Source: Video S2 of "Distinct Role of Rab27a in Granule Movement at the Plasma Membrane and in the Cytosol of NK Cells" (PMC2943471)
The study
The authors use live imaging and automated particle tracking to examine lytic granules in unstimulated NK cells, near the plasma membrane and in the cytosol, and test the roles of the GTPase Rab27a and the cytoskeleton.

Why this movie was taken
It is the untreated reference for the 3D tracking, to compare with drug-treated and Rab27a-knockdown cells. A live human NKL cell expresses GFP-FasL (green), which labels lytic granules; nothing marks the cell outline, nucleus or cytoskeleton. Single 3D view, high-speed spinning disc confocal: 20 time points about 1 s apart, each a stack of 40 planes 0.2 µm apart. Each grid square is 1.0 µm. Coloured lines are software tracks; in a related figure colour means time (blue start, yellow end), probably also here. The supplied first frame reads 2.194 s and the last 0.000 s, so the clock may wrap or the frame order may be altered; check it.

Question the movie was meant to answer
How do lytic granules behave inside an NK cell without stimulation or drug treatment?

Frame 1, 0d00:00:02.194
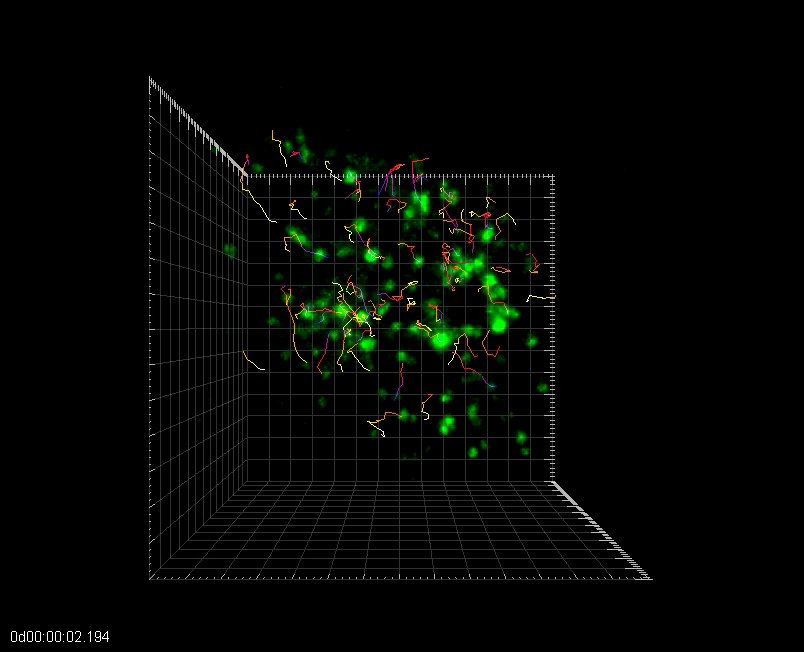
An NK cell kills with lytic granules, secretory lysosomes that typically carry perforin and granzymes. FasL sits in their membranes, though some studies place it in separate granules lacking those proteins (PMC9088006). From other work, microtubule motors carry granules through the cytosol: dynein toward the microtubule-organising centre, kinesin-1 with Rab27a outward in cytotoxic T cells (PMC5826174). Cortical actin and Rab27a influence their behaviour near the plasma membrane. Target contact normally gathers granules at the organising centre and polarises them toward the synapse. This untreated NKL cell provides the reference for asking how much movement exists without that signal, and how much depends on Rab27a or the cytoskeleton.

Here the cell holds dozens of GFP-FasL granules dispersed over about 12 µm by the rear grid, not gathered at one site. That distance is a maximum, because granules in front of the grid look magnified. Some sit alone; others crowd into bright clusters, where neighbours may overlap or be unresolved. The tracks already drawn appear to summarise the recording, so they record granule motion that this still cannot show directly. Some granules take fairly straight runs of roughly 2–4 µm, suggesting motor transport, while others turn back or wander within about a micrometre, as expected of tethering, crowding or diffusion. Several paths cross at one cluster, possibly around the organising centre, but microtubules are unlabelled. The clock starts at 2.194 s, so the order of later frames needs checking.

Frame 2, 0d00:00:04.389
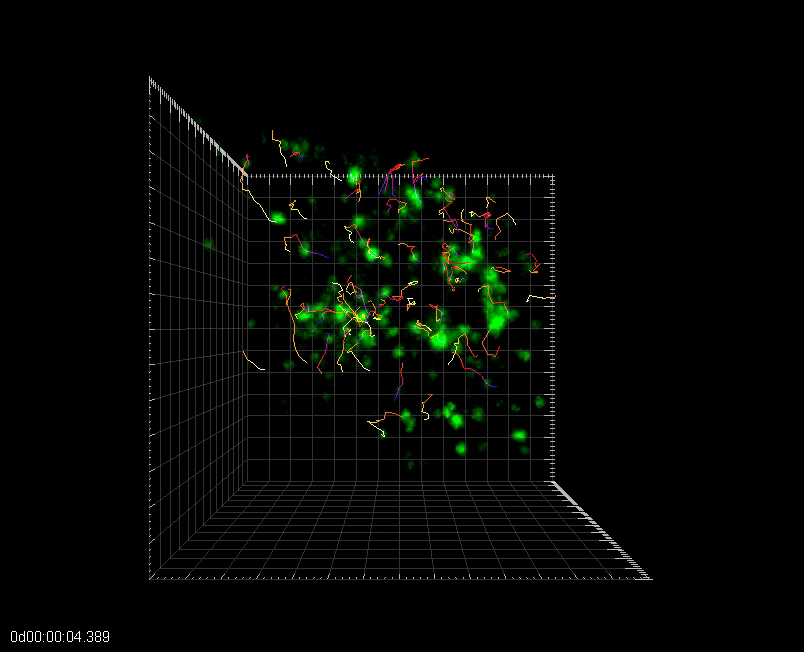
Without any target contact, the NKL cell keeps moving some lytic granules while holding others nearly in place. One granule left of centre slides about 0.7 µm along its track in 2.2 s, a projected average near 0.3 µm/s. That directed step fits microtubule motor transport, perhaps with pauses, though two time points cannot identify the motor. Nearby, an elongated granule signal is gone and a bright granule now lies about 1 µm away; this may be the same granule, but its identity is uncertain. Several peripheral granules shift about half a micrometre or less.

The large clusters stay put while their edges rearrange, and one granule above the right-hand cluster appears to have moved up against it. Tethering or crowding could hold these groups, but the GFP-FasL population does not converge on one site. The sliding granule leaves the blue end of its track as the clock advances, supporting blue as early and forward order here.

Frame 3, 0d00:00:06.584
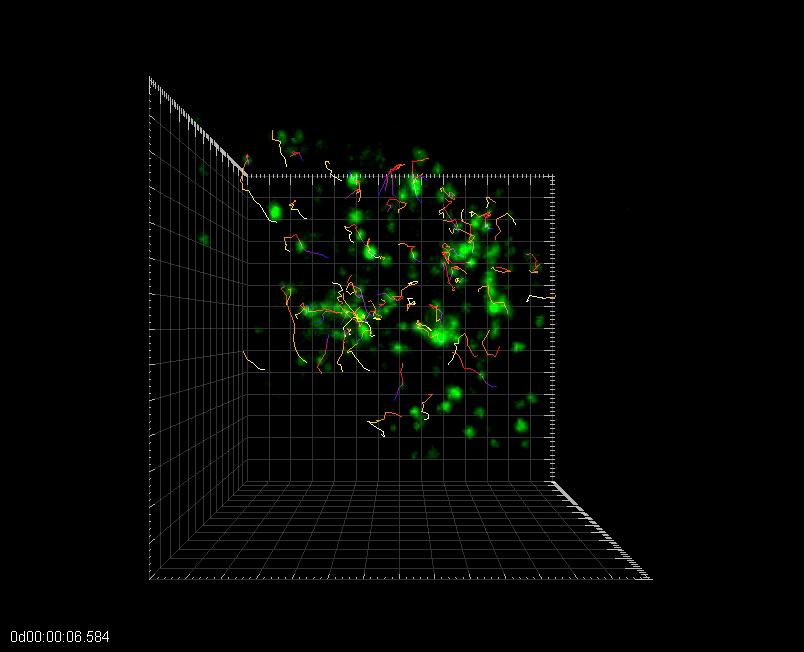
The unstimulated NKL cell shifts part of its granule population together while single granules change pace. The bright group near the top of the field and parts of the right-hand clusters move upward by about 0.4–0.5 µm in 2.2 s. Several lower peripheral granules go roughly the same way by 0.4–0.9 µm, although individual matches are uncertain. The left-hand cluster with crossing tracks barely follows. So many granules sharing a direction over such a wide area suggests local cell or cortex movement, added to individual transport; no outline marker can separate the two.

The sliding granule left of centre slows, covering only about 0.3 µm after 0.7 µm in the last interval, as expected if a motor-driven run gives way to a pause. Meanwhile, a smaller granule becomes distinct about 1 µm from a bright upper-central granule that barely moves. It lies on a track leading away, so it has probably left this neighbour, and the two were perhaps only overlapping. The granule population stays dispersed.

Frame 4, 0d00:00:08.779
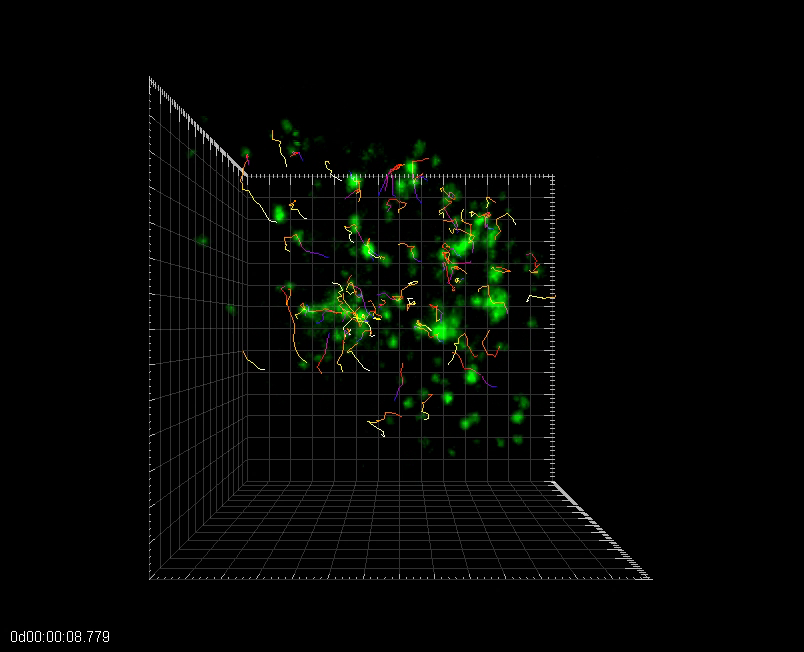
The unstimulated NKL cell continues to mix stop-and-go transport with slower, shared movement. The bright group near the top of the field again moves upward, its leading part by up to 0.8 µm, and several lower peripheral granules shift the same way by 0.4–0.5 µm. The right-hand groups follow by about 0.2 µm, while the left-hand cluster stays in place. This repeat strengthens the case for local cell or cortex movement carrying one part of the cell's granules beneath their individual motion. One bright lower granule may have jumped about 1.1 µm, but an alternative match exists.

The sliding granule left of centre resumes, covering about 0.4 µm along its track after its slow interval. That fits a pause in transport rather than permanent capture. The smaller granule that left the bright upper-central one is probably now against the next granule above, about half a micrometre further on, where the two form one elongated signal. Contact or overlap is more likely than fusion, and the bright granule left behind hardly moves. On the right, an elongated group separates into two, so at least some clustering there is loose and temporary. The population remains dispersed.

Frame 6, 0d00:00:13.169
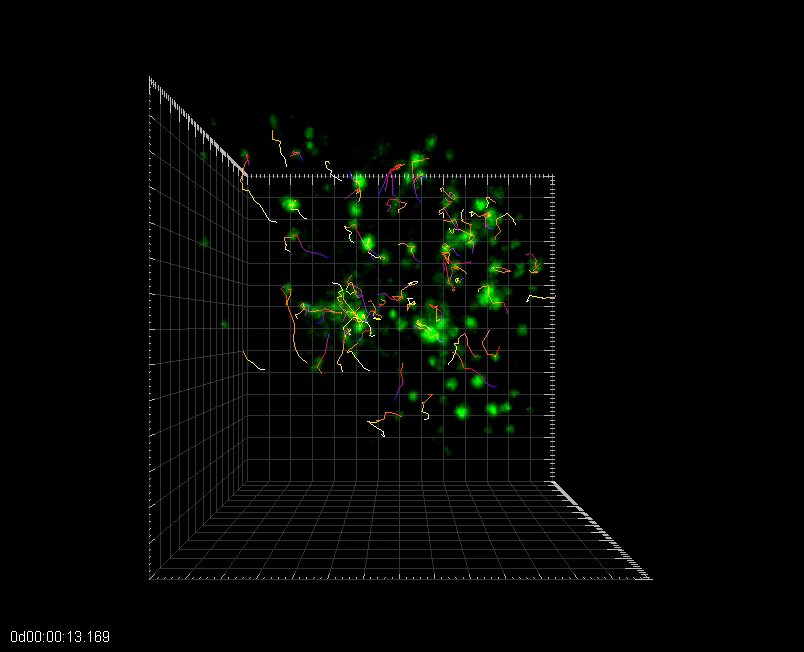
The resting NKL cell keeps rearranging its lytic granules locally without sending them to one site. The sliding granule left of centre has nearly stalled, moving about 0.2 µm in 4.4 s. It sits where its track bends, so it may be about to switch microtubules or change motor engagement. A bright granule farther up on the left does the opposite, holding still for 2 s and then stepping about 0.7 µm, if it is the same one.

The elongated pair above the upper-central granule draws apart, with one part moving about 0.6 µm upward, which supports contact or overlap rather than fusion. Two lower-right granules likewise appear to merge briefly and then separate while shifting sideways, and the right-hand clusters join and part again.

Lower granules now move in mixed directions, so the shared upward movement noted earlier is not uniform. Local cell movement still cannot be excluded. The left-hand cluster stays anchored or confined, although its microtubules are unseen.

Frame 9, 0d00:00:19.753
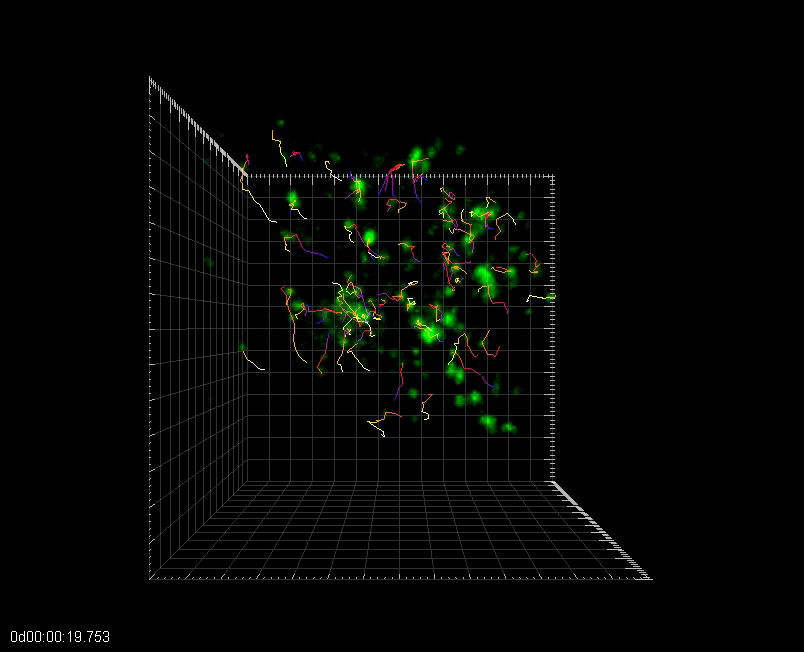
The resting NKL cell alternates granule waiting and movement, and one granule begins to leave while its neighbour stays. On the outer left side of the crossing-track cluster, a bright granule holds its place. A smaller granule becomes distinct about half a micrometre below it at 15.4 s, probably having lain against it, and starts along a long path. It covers about 0.4 µm in each of the next two steps, near 0.2 µm/s. Because its neighbour stays, this is individual transport rather than movement of the cell.

The sliding granule left of centre rounds the bend in its track, moving only about 0.3 µm in 6.6 s, consistent with a pause or weak tether. The upper-central pair draws further apart, to about 1.2 µm, as its upper member approaches the brighter granule above. That again favours contact over fusion.

On the right, a lone granule probably steps about 0.8 µm to join the central cluster, which itself hardly moves. Farther right, two granules merge into one elongated signal, more likely through overlap than fusion. Lower granules converge in some pairs while others move apart. These differing directions weaken the idea that whole-cell drift dominates and favour individual transport or confinement. The population remains dispersed.

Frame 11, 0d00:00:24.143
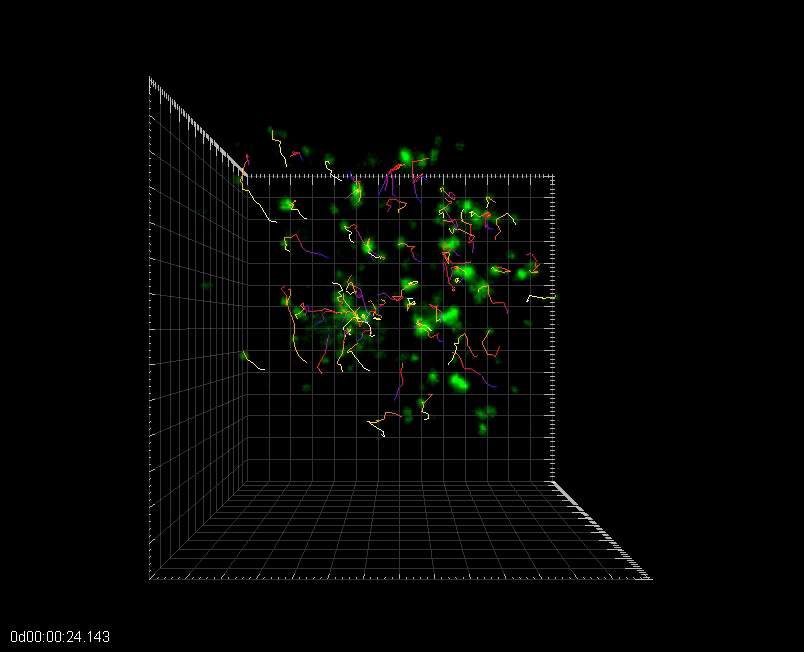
The resting NKL cell still moves granules one by one beside others that wait. The small granule on the outer side of the crossing-track cluster keeps travelling down its long path, about 0.4 µm and then 0.55 µm, holding near 0.2 µm/s. Such steady, one-way travel fits motor transport better than diffusion, though no microtubule is labelled. The brighter granule it left behind now creeps too, about 0.2 µm and then 0.3 µm, so its wait was not permanent anchoring. The sliding granule left of centre shifts about 0.3 µm beyond its bend, so its stall was a pause. The bright upper-central granule, nearly still at first, moves about 0.4 µm down its track.

Groups turn over in both directions. On the right, the bright group breaks into two foci about 1 µm apart. Among the lower-right granules, three lined up in a row probably draw into one elongated signal within 2.2 s, while another may rise nearly 1 µm from below. Overlap in depth could mimic such joining. The crossing-track cluster holds its place, and the scattered local meetings bring no convergence of the whole population.

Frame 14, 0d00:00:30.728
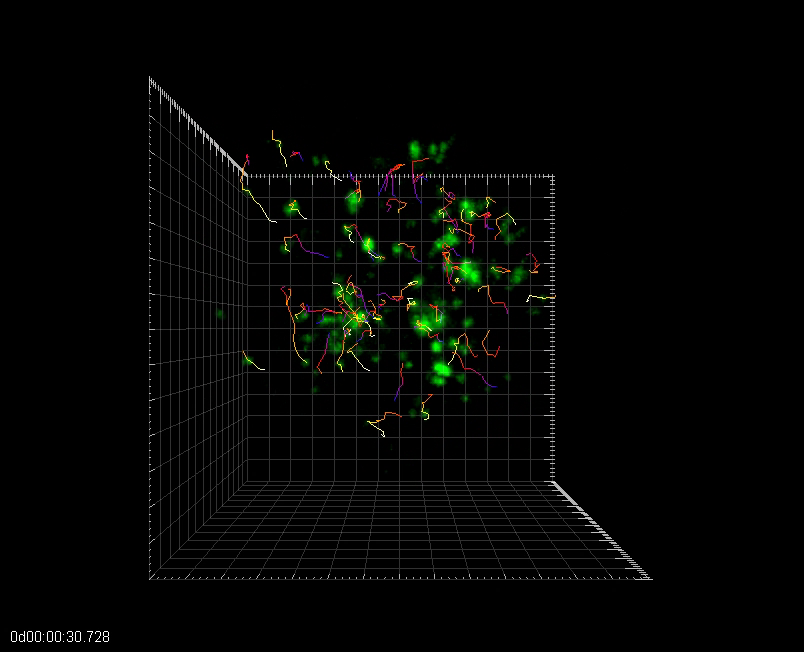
The resting NKL cell carries one small granule steadily along the outer side of the crossing-track cluster while others stay parked. It advances about 0.4–0.5 µm in each 2.2 s step and reaches the far end of its path by 30.7 s. Since it became distinct at 15.4 s it has covered roughly 3 µm at a nearly constant 0.2 µm/s. That persistence favours directed transport over diffusion, at a modest speed for a motor. The brighter granule it left stays near the top of the path until 28.5 s and is gone from there at 30.7 s; whether it moved, changed depth or faded is unclear. The sliding granule left of centre and the bright upper-central one barely move.

The lower-right granules regroup. The outermost shift upward by about 1 µm in the first 2.2 s, while a brighter elongated group strings out and then parts into separate foci. This shared inward shift revives local cell or cortex movement as a contributor there, since granules farther left do not follow. One bright focus in the central-right group disperses or leaves, while two groups above it close up. The crossing-track cluster persists, and the population stays scattered.

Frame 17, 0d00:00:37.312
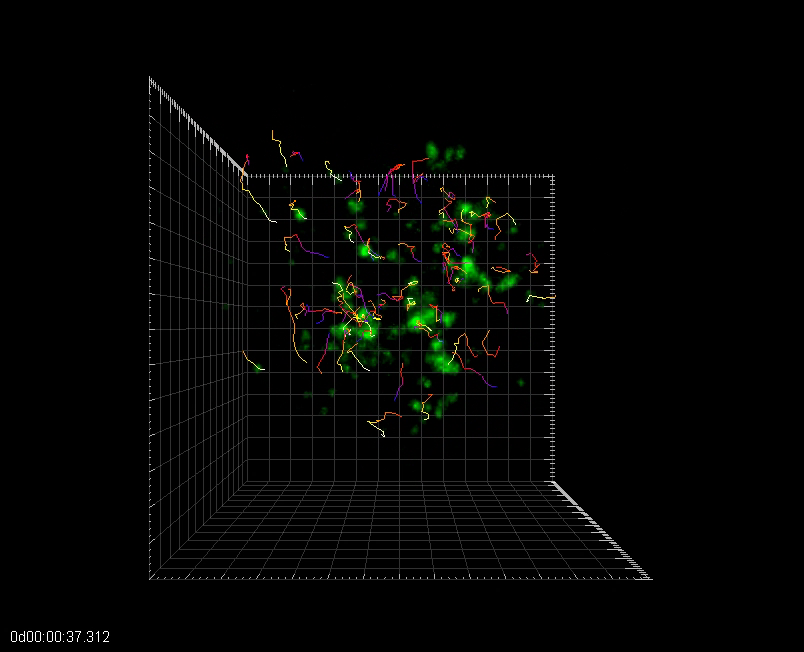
The resting NKL cell begins to hold more of its granules centrally, while some long-parked ones are released. The central part of the field, from the crossing-track cluster to the central-right group, gains about a fifth in GFP-FasL signal although the total slightly falls, so bleaching cannot explain it. Its share rises from about a third to two-fifths. Granule movement or a shift in the cell could both do this.

The granule farther up on the left, seen stepping earlier, now creeps steadily about 0.5 µm along its track, and one at the lower-left edge covers a similar distance. Both average under 0.1 µm/s, slow enough for weak tethering, halting transport or local cell movement. The bright upper-central granule instead waits until 35.1 s, then shifts about 0.3 µm. The small granule that travelled the long outer path is lost beyond the end of its track.

Three or so granules at the top shift sideways together by 0.7–0.8 µm, again suggesting local cell movement. Granules on the right edge move the opposite way, so uniform drift cannot explain everything.

A granule appears beside the central-right cluster and then closes on it, while the two foci below draw together. The crossing-track cluster gains bright foci on its lower side, so its membership probably changes even though its site holds.

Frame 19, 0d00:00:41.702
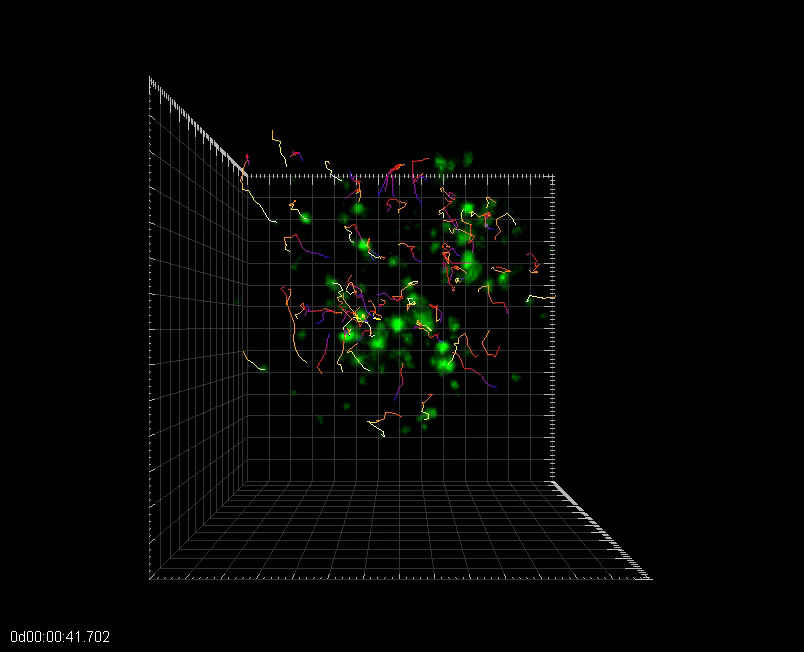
The resting NKL cell sends some granules between local groups and empties the crossing point, while keeping much of its signal in the central region. A bright granule leaves the central-right group and moves toward the crossing-track cluster, about 0.3 µm and then 0.55 µm in successive 2.2 s steps. This steady direction, near 0.2 µm/s, favours slow or interrupted motor transport over random jitter, though the motor and microtubule are unseen. Meanwhile, a focus on the lower side of the crossing-track cluster moves about 0.6 µm away from the crossing point, and a second lower focus brightens. The signal at the crossing point itself falls by more than half in 4.4 s, far more than the whole field does, leaving a small remnant. The cluster is therefore dispersing outward, or changing depth, rather than holding its granules fixed.

The creeping upper-left and lower-left granules advance another 0.2–0.3 µm, as does the upper-central one. On the right, an elongated signal condenses into one focus, probably through overlap. The left-side creepers reach the pale ends of their tracks, supporting forward order and suggesting that this is the end of the recording.

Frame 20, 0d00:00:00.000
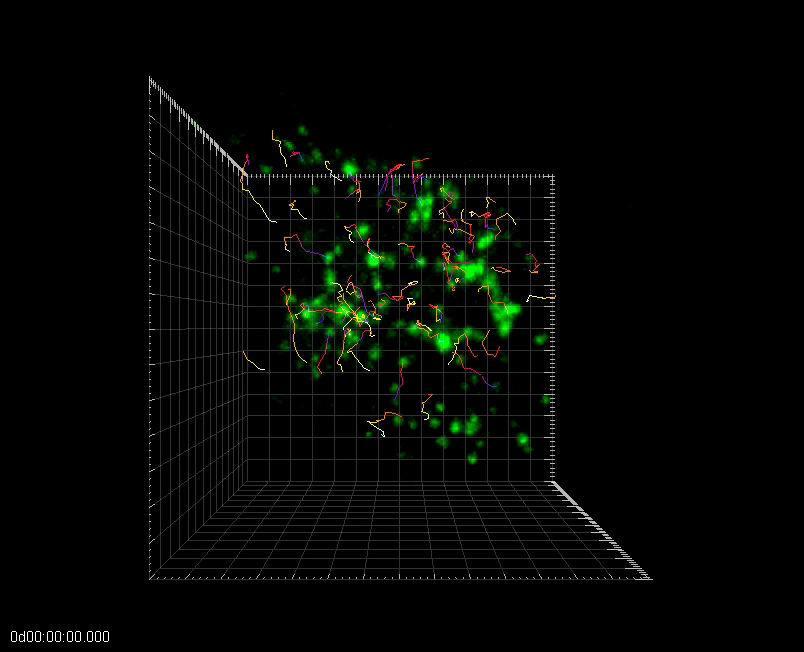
The NKL cell has returned to its starting arrangement only because the clock wraps to 0.000 s; this is the first time point, not a sudden burst of movement. Granules now sit at the blue ends of several tracks, including the sliding granule left of centre, confirming blue as early and the previous frame as the end.

Comparing start with end shows what about 42 s of unstimulated movement adds up to. The crossing-track site holds granules at both times but only a remnant at the end, and it loses many on its outer left side. The large right-hand group has left its starting place, and resolvable lower granules fall from about 19 to 5. Bleaching or loss from the imaged depth contributes, since total signal drops by almost half. It cannot account for the central region, which gains about a fifth in signal and rises from a fifth to over two-fifths of the total. The population has therefore truly shifted inward. Motor transport could contribute, but so could cell movement. Without stimulation, the granules remain mobile but spread over several central groups rather than gathering at a single site.

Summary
An NK cell stores killing proteins in lytic granules that must reach its surface when it meets a target. In other work, microtubule motors carry them and cortical actin and Rab27a shape their behaviour near the membrane. In this unstimulated NKL cell, GFP-FasL granules stay mobile for about 42 s. A sliding granule moves 0.7 µm by 4.4 s, slows, resumes by 8.8 s and nearly stalls by 13.2 s. Between 4.4 and 8.8 s the upper, lower and right-hand granules shift upward together while the left-hand cluster stays. A small granule separates from a parked neighbour at 15.4 s and travels about 3 µm by 30.7 s at a steady 0.2 µm/s. Other granules wander, and loose groups join and part throughout. By 37–42 s outer granules thin out and the central region's share of signal rises from a fifth to over two-fifths, in several groups rather than one site. The last frame supplied is time zero. Its clock implies 2.2 s steps, not about 1 s; shorter steps would roughly double my speeds. Distances use the rear grid, so they are maxima for granules nearer the viewer.

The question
Lytic granules in an untreated, unstimulated cell are already mobile, but unevenly so. Some make directed steps, some pause or creep, and others stay near groups whose members change. They do not need target contact to move, and this movement does not amount to polarised delivery. The movie answers partly. It shows the behaviour in the 2.2–8.8 s frames (stepping and pausing), 15.4–30.7 s (steady travel beside a parked granule) and 0.0 against 37.3–41.7 s (inward redistribution). Alone it cannot show the roles of Rab27a, actin or microtubules, or which granules lie at the membrane. The study's nocodazole movie helps: its granules mostly jitter in place, and the granule pattern is largely kept after about 8 s (correlation 0.83), against 0.33 after 4.4 s here. That supports microtubule dependence, but it compares one cell with one cell. Crowded overlapping granules, signal loss of almost half and intervals of about 2 s also limit identities and speeds.

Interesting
1. The crossing-track site keeps its place while its granules change, then loses more than half its signal between 37.3 and 41.7 s. It could be a trafficking hub at the microtubule-organising centre. I am moderately sure of the turnover, but the identity is a guess. Test it by labelling pericentrin and tubulin, and by photoactivating granules to measure how long they stay.

2. Upper, right-hand and lower granules shift together between 4.4 and 8.8 s, and the lower limit of the field rises roughly 1–2 µm between 2.2 and 37.3 s. Local edge retraction, cell movement or flow could carry granules alongside motors. I am fairly sure of the shift and unsure of the cause. Image a membrane marker and LifeAct, and subtract cell motion from tracks.

3. One granule travels steadily for 15 s while its immediate neighbour stays or creeps. Tethering and motor engagement are therefore probably set granule by granule. I am fairly sure of the path, which can be followed in every frame, and unsure of the mechanism. Image faster with sparse labelling and microtubules, then compare waiting times and run speeds after Rab27a knockdown, nocodazole or dynein inhibition.

